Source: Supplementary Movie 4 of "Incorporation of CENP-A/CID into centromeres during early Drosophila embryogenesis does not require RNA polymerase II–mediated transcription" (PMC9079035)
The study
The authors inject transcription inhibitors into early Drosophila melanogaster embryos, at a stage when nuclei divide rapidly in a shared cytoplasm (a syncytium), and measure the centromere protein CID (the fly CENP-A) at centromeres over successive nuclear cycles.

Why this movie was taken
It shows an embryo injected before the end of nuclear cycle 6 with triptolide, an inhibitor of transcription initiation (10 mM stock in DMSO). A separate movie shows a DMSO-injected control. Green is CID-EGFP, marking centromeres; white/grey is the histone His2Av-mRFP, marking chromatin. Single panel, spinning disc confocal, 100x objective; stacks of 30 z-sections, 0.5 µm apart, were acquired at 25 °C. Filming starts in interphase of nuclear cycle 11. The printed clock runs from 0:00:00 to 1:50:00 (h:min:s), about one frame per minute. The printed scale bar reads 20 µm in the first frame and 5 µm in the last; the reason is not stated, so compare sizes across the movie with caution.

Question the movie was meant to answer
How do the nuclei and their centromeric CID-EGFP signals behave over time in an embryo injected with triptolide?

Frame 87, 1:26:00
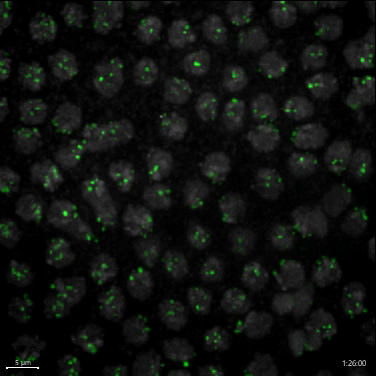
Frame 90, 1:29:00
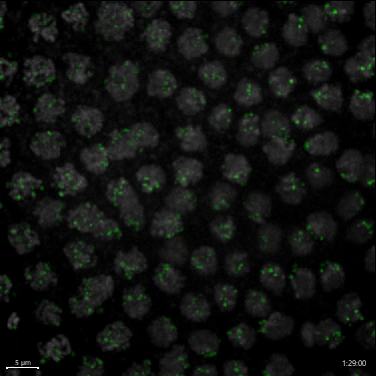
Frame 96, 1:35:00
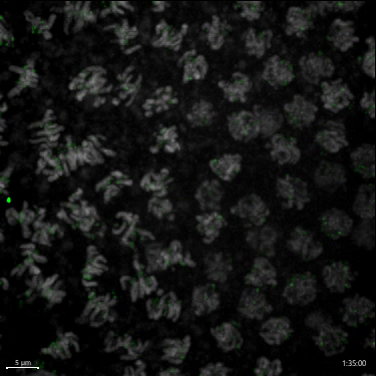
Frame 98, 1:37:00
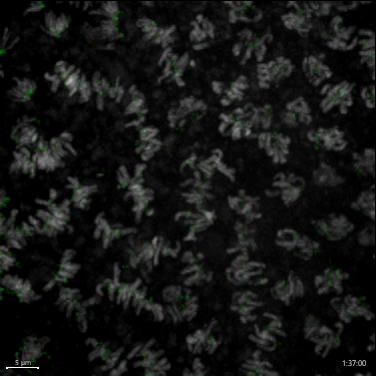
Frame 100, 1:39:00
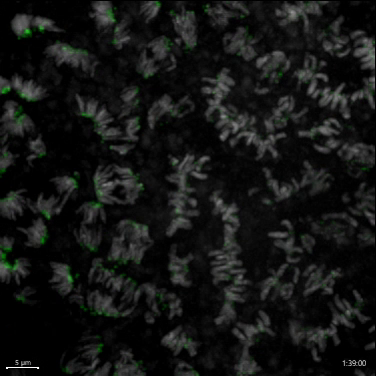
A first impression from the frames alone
An extra, near-complete mitosis 14 replaces the interphase 14 pause. Frames: after about 45 min without division, nuclei condense from 1:26-1:29, start anaphase at 1:36-1:41 and rebuild nuclei by 1:44. My earlier notes record that the DMSO embryo stays in interphase here and that α-amanitin also gives a mitosis 14. Established: zygotic products normally help remove Cdc25 and hold Cdk1 inactive. Inference: maternal supplies can still drive mitotic entry and exit and CID-led segregation, so stopping needs new transcription. The background does not mention this division.

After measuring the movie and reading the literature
Drug-treated fly embryos attempt one extra division
When a fly embryo cannot switch on its own genes, its nuclei enter one extra round of division instead of pausing, but the nuclei do not double in number and many end up fused and misshapen; the paper reports this, and it was already known with another inhibitor.

A normal fly embryo divides its nuclei thirteen times in shared cytoplasm and then pauses in interphase 14 while cells form. The molecular cause of what follows cannot be tested in these movies: no Cdk1, Twine or RNA reporter was imaged.

The extra division is real. Chromosomes condense in 16 of 16 regions of the triptolide field late in the movie, and in 0 of 16 in the DMSO and buffer controls after M13; the same test finds M13 in all four movies. Five mitoses are seen: one at frames 3-6 and four peaks at 14.4, 29.3, 52.7 and 97.9. DMSO begins at the same stage and makes four. So the last is M14. The legend's start in interphase 11 does not fit, since M10 is already under way. The left side leads all four measured mitoses.

'Near-complete' does not hold for the nuclei. They fall from 78-85 to 53-64 instead of doubling, while control M13 doubles cleanly by the same measurement. Total histone signal is kept, so merging is the likely reason. Two results limit this. Many sister chromosome sets do separate at frames 99-101, and I did not count clean anaphases. Also, the treated embryos already fell short at M13, so the failure is not special to M14. CID spot counts were uninformative.

The pause is not wholly replaced: M14 comes 45.2 min after M13, about twice the preceding 23.4 min.

The alpha-amanitin embryo repeats M14 (44.8 min; 16 of 16 regions). Two inhibitors with different mechanisms therefore agree, one embryo each, against two quiet controls. The paper's RT-qPCR finds early zygotic transcripts at 1.4-6.8% of DMSO, including the mitotic brake Z600/frs. Loss of zygotic transcription is the best cause, about 0.9; the steps through Twine, Tribbles and Cdk1 are known from other work and only inferred here. A low nuclear-to-cytoplasmic ratio after earlier failures may contribute, and one embryo cannot separate it.

The source paper reports all the essentials: a premature, synchronous, highly abnormal M14 with both drugs, no cellularization, stills in Fig. 1a and 2a, and the conclusion that maternal supplies are insufficient by then. All listed figures and the supplementary PDF were opened. A review describes the alpha-amanitin result. This is an ordinary, already reported result; only the interval, wave and counts are added, each from one embryo per condition.

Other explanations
1. Miscounted cycle (M13 or M15). For: the legend's start in interphase 11 would make it M15. Against: M10 is visible at frames 3-6, DMSO shows four mitoses then the usual pause, and Fig. 2a labels agree. 0.02.
2. Low nuclear-to-cytoplasmic ratio after failed earlier anaphases causes the extra cycle, as in haploids. For: 78-85 nuclei against about 130 in DMSO, and M13 did not double them; <70% DNA gives an extra division. Against: alpha-amanitin had far fewer catastrophic anaphases (about 8% against 25% at M13, read off Fig. 2d) yet the same interval; merged nuclei keep their DNA. Not separable from the main explanation in one embryo; may contribute. As sole cause 0.05.
3. Triptolide off-target action. The paper raises it for the stronger anaphase defects. Plausible for part of the failed division, unlikely for M14 itself, since alpha-amanitin reproduces it. 0.02.
4. Injection, solvent or light damage. Against: 0 of 2 controls. <0.01.
5. Repeated frames or display scaling. Cannot make condensed chromosomes and polar CID. <0.01.

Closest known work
Nearest: PMC9079035 (source, opened): same drug, embryo and event, including premature timing, synchrony and failure. Nothing essential is left as new; only the numbers added here (45-min interval, counts, wave) from one embryo per condition.
PMC8228447 (review, opened at passages): alpha-amanitin removes zygotic transcription and gives an additional synchronous division; discusses Twine, Tribbles, Fruhstart and zelda. Same biology; different drug.
PMC7162543 (opened at passages): extra nuclear division in 30-50% of PpV and 10% of tribbles mutants, tied in PpV to Twine level. Same outcome by genetics, no inhibitor.
PMC3813724 (only its abstract passage seen): mitotic wave speed falls with cycle, in line with the slower last wave.
PMC3616919 and PMC9667882 (opened): nothing on an extra division in the passages found.
Edgar and Datar 1996: not opened; known only as the source's citation for M14 under alpha-amanitin.

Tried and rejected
Cycle miscount: tested with early frames and DMSO, rejected. Frame repeats: four pairs found, not responsible. 'Near-complete' division: rejected on nuclear counts with working positive controls, though many sister sets do separate. Failure being special to M14: rejected, M13 already falls short in both inhibitor embryos. CID spot count as a doubling test: rejected, it misses the known DMSO doubling. Slower wave (1.91 against 0.86-1.07 min/100 px) as a novelty: one field, and slowing with cycle is published. Longer condensation at M14 (8 against 6 min): DMSO M13 also gives 8. Early object counts (before about frame 20) pick up background and were not used.

